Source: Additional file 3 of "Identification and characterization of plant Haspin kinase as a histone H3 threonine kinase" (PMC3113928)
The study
Haspin kinases are known from yeast and animals, where they act in mitosis. The authors study the candidate Haspin of Arabidopsis thaliana, AtHaspin: its kinase activity in vitro, where the protein is in cells, where it is expressed in the plant, and what a kinase-domain mutant does to root growth.

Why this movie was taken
It belongs to time-lapse imaging of the protein's subcellular localization in plant tissue, alongside movies of root tips and of cultured tobacco BY-2 cells. It shows a torpedo-stage embryo from a transgenic Arabidopsis plant expressing AtHaspin fused to GFP under the native AtHaspin promoter. No other treatment is stated. There is one panel, in greyscale; brightness is the AtHaspin-GFP signal, and no separate DNA or microtubule marker is mentioned. Images were taken every 1 min with a 40x objective; the printed clock (h:min) runs from 00:00 to 02:11. Arrowheads, where they appear, mark cells the authors identified as mitotic. No scale bar is given.

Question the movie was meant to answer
Where is AtHaspin-GFP within the cells of the embryo, and does its distribution change over time, including in cells that divide?

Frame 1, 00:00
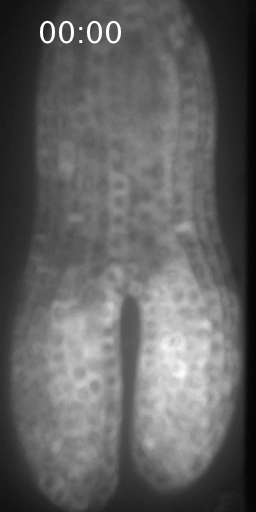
This torpedo-stage Arabidopsis embryo consists of two young cotyledons flanking the shoot apical region at the base of their cleft, joined to an axis of hypocotyl and embryonic root. Its protoderm, ground tissue and central provascular strand are laid out as cell files that lengthen by oriented divisions. In yeast and animals, Haspin phosphorylates histone H3 at Thr3 in mitosis, helping to recruit Aurora kinase to centromeres. A kinase with chromatin as its substrate must reach the chromosomes, either by entering the nucleus or when the envelope breaks down at mitosis. The movie tests how the plant protein manages this, using AtHaspin-GFP under its own promoter.

At the start, most resolvable cells hold AtHaspin-GFP in the cytoplasm: they appear as bright rings around a round, dark centre, clearest in the cotyledons and in a single file along the axis. These centres are probably interphase nuclei that largely exclude the fusion, although without a DNA marker some could be vacuoles. The cotyledons are brighter than the axis, suggesting more protein or denser cytoplasm, though out-of-focus light from thick tissue may contribute. A few axis cells contain compact bright patches, but one frame cannot show whether they are dividing.

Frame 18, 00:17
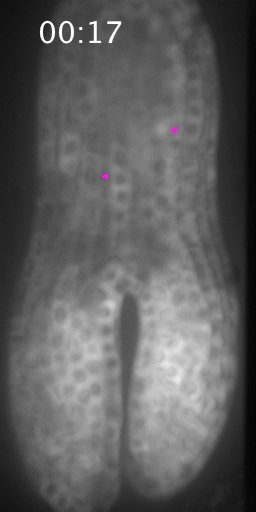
One axis cell has probably entered mitosis and opened its nuclear envelope, letting AtHaspin-GFP into its centre. The authors mark this inner cell as mitotic by 00:06, while a dark, nucleus-sized centre still excludes the fusion. The centre stays dark to 00:09 and is filled by a compact bright patch at 00:10, which persists to 00:17. A switch within one minute fits barrier breakdown better than slow import or new synthesis. Chromosome binding would fit Haspin's known substrate, but without a DNA marker the protein could equally be on the spindle or simply filling the opened space. A second marked cell, beside the central file, still keeps a dark centre.

Elsewhere in the axis, a brightly filled elongated cell or cell pair comes to show darker centres inside a bright rim. This may be nuclei re-forming and excluding the protein after division, but it is unmarked and focal drift could produce the same change. Two short transverse bars present at 00:00, each between darker centres, fade by about 00:05 and 00:13; they are probably late cytokinesis. Most cotyledon cells keep their cytoplasmic rings, so the redistribution is confined to individual cells.

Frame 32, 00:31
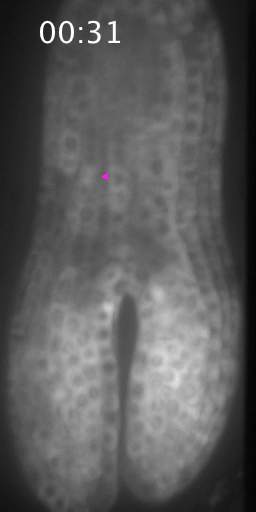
The second marked cell has now probably opened its nuclear envelope: its dark centre lasts to 00:21, and a compact bright AtHaspin-GFP patch fills it at 00:22 and is still there at 00:31. This second case, at a different time and in a different file, makes cell-by-cell redistribution more convincing than a tissue-wide change.

The first marked cell has moved on. Its patch stretches along the file at 00:20–00:22, as a lengthening anaphase spindle region would, then gives way by 00:24 to a thin transverse band that lasts to 00:31. That sequence, about 14 minutes from patch to band, suggests protein collecting at a phragmoplast or forming cell plate, in the orientation that would lengthen a file. The band is faint, though, and cytoplasm squeezed between daughter nuclei could look similar.

Division is not confined to the marked cells. Near the base of one cotyledon, an unmarked cell fills just as abruptly at 00:26 and stays bright, and a cell in the opposite cotyledon does so at 00:27. Most neighbours keep their cytoplasmic rings. Some rings sharpen or blur together, which fits focal drift better than relocalization.

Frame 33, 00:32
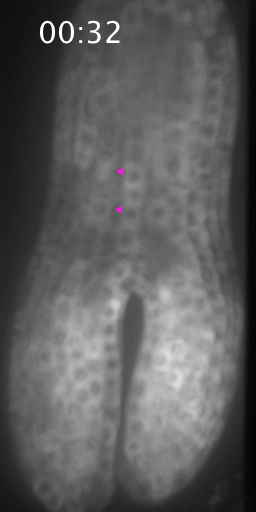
The second marked cell still holds its AtHaspin-GFP patch at 00:32, about ten minutes after it appeared, so the protein is staying concentrated rather than flashing through. The patch, round until about 00:29, is now drawn out along the file, as the first cell's was just before its band formed. That would suit a spindle region lengthening in anaphase, though the stage is a guess without a DNA marker.

The authors now mark a third cell, in the axis slightly nearer the cotyledons. It still keeps AtHaspin-GFP in a cytoplasmic ring around a dark centre, as the second cell did when it was first marked. If it is entering mitosis, its nucleus probably still excludes the fusion, making this a useful "before" state.

The axis has swung sideways while the cotyledons barely moved. One minute is far too short for growth, so the embryo was probably displaced passively, and the focal plane shifted with it. Rings that newly sharpen or fade along the axis are therefore not evidence of relocalization.

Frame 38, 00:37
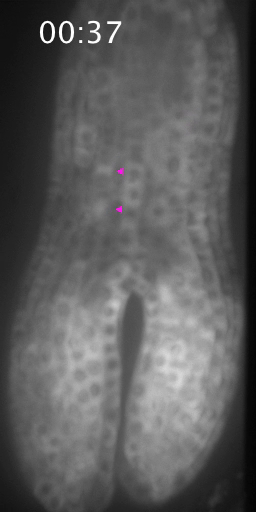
The third marked cell has probably just lost its nuclear envelope, letting AtHaspin-GFP flood the region that had excluded it. Its cytoplasmic ring and dark centre last until about 00:34, then by 00:35 a bright patch fills the centre and persists to 00:37. This abrupt switch fits barrier breakdown better than slow import or new synthesis, and supports reading the dark centre as a nucleus. Whether the protein then binds chromosomes or the spindle remains unresolved.

The second marked cell appears to have moved on to cytokinesis: its rounded patch flattens from about 00:35 and is a short transverse band by 00:37. That is about 15 minutes after the patch appeared, close to the first cell's timing. The repeat strengthens the idea that AtHaspin collects at the phragmoplast or cell plate, although cytoplasm between daughter nuclei could still contribute.

The unmarked cell at the cotyledon base stays bright without forming a clear band, while most neighbours keep their rings.

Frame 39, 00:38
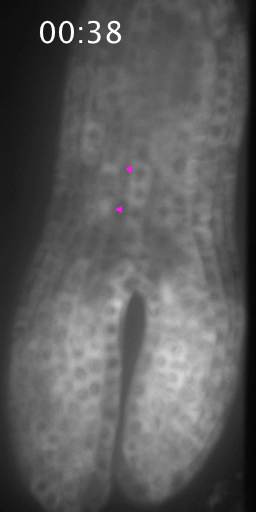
The embryo's cells show no new redistribution of AtHaspin-GFP in this minute; the main event is mechanical. The axis has swung sideways again, most toward the root end and hardly at all in the cotyledons. A whole axis pivoting within a minute is too fast for growth, so the embryo probably shifted passively in its mount.

The second marked cell still carries its short transverse band, which travelled with the surrounding tissue. Surviving that shift makes the band more likely to be a real accumulation within the cell than a chance focal overlap, and it still fits a phragmoplast or young cell plate, though cytoplasm between daughter nuclei is not excluded. The third marked cell keeps a diffuse bright centre with no dark nucleus re-forming, as expected only a few minutes after probable envelope breakdown.

Along the axis flank, cells keep their dark centres and bright surrounding cytoplasm; their small changes in sharpness follow the tilt and do not indicate protein movement.

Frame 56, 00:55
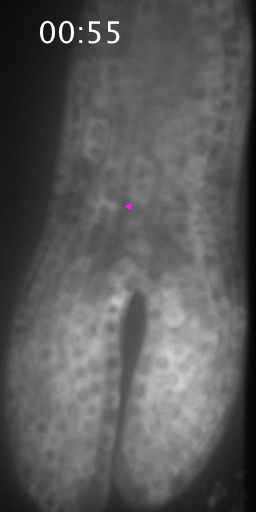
The third marked cell has probably passed from mitosis into cytokinesis, moving AtHaspin-GFP from a central pool to the division plane. Its patch stretches along the file at 00:45–00:48, as an anaphase spindle region would, then shortens to a sharp transverse band by 00:51–00:52, still present at 00:55. The patch-to-band delay is about 16 minutes, close to the first two cells. Recruitment to a phragmoplast or plate fits, though cytoplasm between daughter nuclei could contribute.

Unmarked cells repeat the sequence. The cell at one cotyledon base, bright since 00:26, elongates at 00:38–00:41, forms an oblique band at 00:42–00:46, then loses it. New dark-to-bright switches appear in the opposite cotyledon, beside its inner protoderm, at 00:43; at the axis flank near the cotyledon junction at 00:44; and in an outer axis cell at 00:53. The embryo is thus dividing in several tissues at once, though focus also shifts along the flank.

The second cell's band fades after 00:41, its middle seeming to dim before its ends, as an outward-growing phragmoplast might; by 00:55 dark centres lie on either side. A separate rounded bright cell or small group at the cotyledon base stands out by 00:52.

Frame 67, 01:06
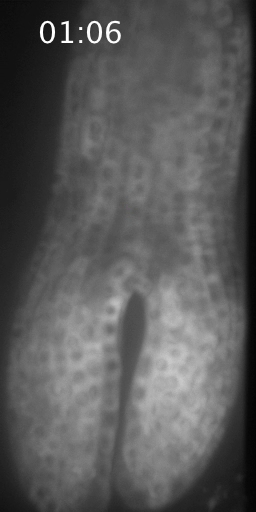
The third marked cell has probably finished cytokinesis and is losing AtHaspin-GFP from the division plane. Its transverse band dims in the middle by 00:56–00:58 and is only a trace by 01:00, while dark centres with cytoplasmic rims lie on both sides, probably daughter nuclei that exclude the fusion again. The second cell's band was similarly brief, which suggests the protein occupies a transient phragmoplast or the cytoplasm around a young plate and does not stay in the finished wall. Whether it is degraded or disperses back to cytoplasm cannot be told here.

Two unmarked cells reach the same band stage. In the opposite cotyledon, the patch that appeared at 00:43 becomes a transverse band at 01:00, with a dark centre beside it by 01:05. At the axis flank, the signal that appeared at 00:44 condenses into a short band by 01:02. Their delays, about 17 and 18 minutes, are close to the marked cells'. The outer axis cell that filled at 00:53 keeps its patch, which is stretched along the file by 01:05–01:06.

The rounded bright cell or group at the cotyledon base persists without a band; it shows at most a faint darker centre, so its stage is unclear.

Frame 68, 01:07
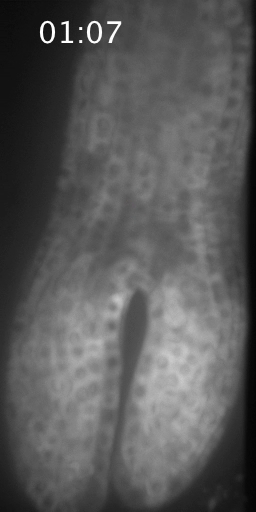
The embryo's cells show no clear redistribution of AtHaspin-GFP in this minute. The axis has shifted sideways again, most toward the root end, while the cotyledons have hardly moved. As with the earlier swings, this is too fast for growth and fits passive movement in the mount, so small changes in sharpness along the flanks say little about the protein.

In the central file, two neighbouring cells keep their dark centres and bright cytoplasmic rims, and the pair travels with the tissue. This makes them more likely to be real compartments that exclude the fusion, probably interphase nuclei, than a chance focal overlap. Their close pairing would suit recent sisters, but it does not prove they came from one of the marked divisions. No transverse band has reappeared there, which agrees with only transient accumulation at the division plane.

The rounded bright cell or group at the cotyledon base is unchanged, so its stage remains unresolved.

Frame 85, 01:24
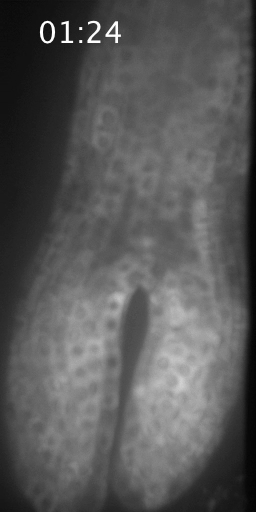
A protoderm cell on the inner face of one cotyledon has probably opened its nuclear envelope, letting AtHaspin-GFP into the space that had excluded it. Its dark centre, clear to 01:13, dims at 01:14 and is a compact bright spot by 01:15 that persists, still rounded, to 01:24. No arrowhead marks it, but nearby cotyledon cells keep their rings, so a focal change is unlikely.

The outer axis cell that filled at 00:53 completes the marked cells' sequence. Its elongated patch collapses to a transverse band by 01:10, sharpest at 01:11–01:14, which then fades from the middle outward; by about 01:20 dark centres lie on both sides, probably daughter nuclei. The patch-to-band delay, about 17 minutes, matches the other dividing cells, and the fading fits a phragmoplast moving outward. The flank cell's band also weakens by about 01:12, although focus varies there.

Beside the central file, a bright patch appears abruptly at 01:10 and lasts beyond 01:20. It may be another mitotic entry, but its contrast is low and the axis had just shifted. Beneath the shoot apical region, a compact patch distinct by about 01:13 has no clear dark-centred precursor, so its stage is uncertain. The central-file pair keeps its dark centres, consistent with interphase exclusion.

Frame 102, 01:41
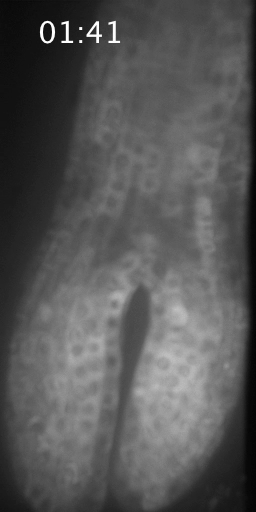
An axis cell beside the bright flank file has probably entered mitosis, its nuclear envelope opening so that AtHaspin-GFP fills the space it was kept out of. Its dark centre stays distinct through 01:32, fades over 01:33–01:34 and is a bright, rounded patch at 01:35, still there at 01:41. Two cells touching it keep their dark centres, so a focal shift is an unlikely cause. The switch is too abrupt for new synthesis, as in the marked cells; whether the protein sits on chromosomes or spindle remains open. A cell in the opposite cotyledon makes the same switch at 01:39–01:40.

The protoderm cell that filled at 01:15 keeps its spot rounded until about 01:39, then the signal begins to flatten across the file by 01:41. That would be the move toward a division plane, about 26 minutes after entry, slower than in the other dividing cells.

At one cotyledon base, the bright cell stands out as a more compact, rounded patch from 01:36, which fits mitosis better than before but still lacks a band. The patch beneath the shoot apical region becomes more diffuse. The central-file pair still excludes the fusion.

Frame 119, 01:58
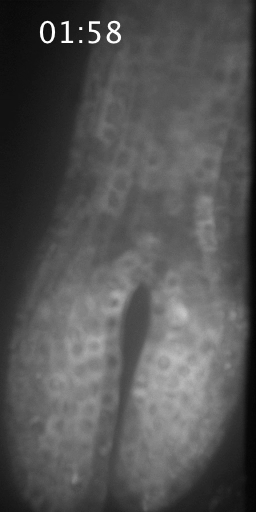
The protoderm cell on the inner face of one cotyledon has probably reached cytokinesis. Its AtHaspin-GFP spot, rounded from 01:15, is now a short bar across the file, with a dark centre on each side from about 01:42–01:45. These are probably daughter nuclei excluding the protein again, with the fusion concentrated between them. The bar stays bright to 01:58, longer than the bands in the axis, so cytoplasm between the neighbouring nuclei may account for it as well as a plate.

The axis cell that probably opened its nuclear envelope near 01:35 is changing stage. Its patch stays compact to about 01:51, narrows into an oblique streak at 01:53–01:55, and by 01:58 survives as a smaller bright spot toward one side. A patch lasting near 16 minutes matches the marked cells, but no clean transverse band is resolved, and focus also softens in the axis. The opposite-cotyledon cell that filled at 01:39–01:40 still holds its patch.

At the cotyledon base, the bright cell's rounded signal holds until about 01:52, then by 01:55–01:58 becomes brighter along one oblique side. This could be protein gathering at a division plane, but it needs to persist. Most cotyledon cells still exclude the protein from their centres.

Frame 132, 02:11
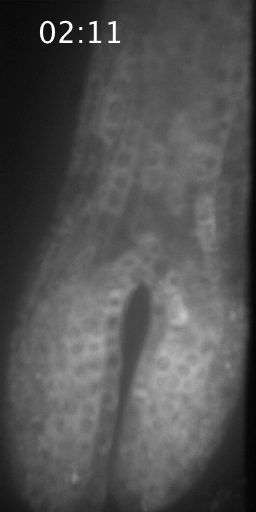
Most of the embryo's cells end the movie as they began, with AtHaspin-GFP in the cytoplasm around dark centres that are probably interphase nuclei. Rings remain across both cotyledons and along the axis, and no new cell shows a convincing switch from dark centre to bright patch.

Two late dividers are still resolving. The protoderm bar persists between two dark centres, probably daughter nuclei; a signal lasting about half an hour fits cytoplasm held between them better than a transient plate alone. The axis cell that filled at 01:35 shows a short transverse bar near its patch's former site from about 02:00, widening by 02:07–02:11, which is probably its late division-plane stage.

The bright cell at the cotyledon base does not confirm the band suggested at 01:58. Its signal alternates between compact and diffuse and has been compact since 01:36, longer than the marked cells' patches, so dense cytoplasm or high expression is as likely as a mitosis.

The three marked cells, and at least five unmarked ones in axis and cotyledons, share one sequence: the kinase is kept out of interphase nuclei, enters the centre abruptly at mitosis, then gathers at the division plane. Chromosome or spindle binding needs separate markers.

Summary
AtHaspin-GFP is mainly cytoplasmic in interphase cells and reaches the cell centre abruptly at mitosis. At 00:00, most resolvable cells are rings of fusion protein around dark, probable nuclei. Three marked axis cells then redistribute it at different times. Each loses its dark centre within about a minute, at 00:10, 00:22 and 00:35. The patch later stretches along the file, as an anaphase spindle region would, and becomes a transverse band about 14–16 minutes after entry: at 00:24, 00:36–00:37 and 00:51. The switch fits nuclear envelope breakdown, and the bands fit a phragmoplast, young cell plate or the cytoplasm around it. Unmarked cells repeat the sequence: at one cotyledon base (00:26 to about 00:42), in the opposite cotyledon (00:43 to 01:00), at the axis flank (00:44 to 01:02), in an outer axis cell (00:53 to 01:10) and, more slowly, in a protoderm cell (01:15 to 01:41). Most bands fade within minutes, leaving dark-centred daughters. An axis cell (01:35) and an opposite-cotyledon cell (01:39–01:40) enter later. Most cells kept their rings to 02:11, while the axis shifted passively and focus drifted.

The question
The movie answers this largely. Interphase localization is clear: rings in the cotyledons and axis at 00:00, 00:32, 01:24 and 02:11 show cytoplasmic AtHaspin-GFP largely excluded from the probable nuclei. Distribution does change in dividing cells. The third marked cell shows this best: ring to 00:34, central patch at 00:35, elongation at 00:45–00:48, transverse band by 00:51–00:52, and only a trace by 01:00. The outer axis cell (00:53 to 01:20) is an equally complete unmarked example. Without DNA, envelope or microtubule markers, this movie cannot show whether the central protein binds chromosomes, associates with the spindle or simply fills the opened space. The authors' BY-2 movie helps: there AtHaspin-tdTomato is kept out of the nucleus, fills it as the tubulin-labelled spindle forms, stays even across the spindle region without matching its fibres, and later lies between the daughter nuclei. That is induced expression in another species, so it guides the reading without settling it. Drift and out-of-focus light limit the faintest unmarked cases.

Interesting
1. Dividing cells gather AtHaspin-GFP at the division plane. Haspin might act during cytokinesis, beyond its known chromatin role, or cytoplasm may be squeezed between daughter nuclei. In the BY-2 movie the protein fills the whole zone between the daughters, with a thin dimmer line at mid-plane, so a plate-specific location is doubtful. My confidence is moderate. Imaging it with microtubule and cell-plate markers, alongside free GFP, would separate these; the kinase-domain mutant could be checked for plate defects.

2. Interphase nuclei probably exclude the fusion, and entry within about a minute suggests that envelope breakdown gates access to chromatin. Exclusion is fairly certain, but its mechanism is unknown: active export, cytoplasmic anchoring or fusion size could each cause it. Blocking nuclear export, or adding a nuclear localization signal to the fusion, would test this.

3. A rounded bright cell or group at one cotyledon base, separate from the cell that divided there earlier, and an axis flank file stay brighter than their neighbours (01:24, 02:11). Expression could vary with cell-cycle stage or tissue identity, but dense cytoplasm or depth could mimic it. My confidence is low. Confocal imaging with a constitutive cytoplasmic reference and cell-cycle and tissue reporters would help.

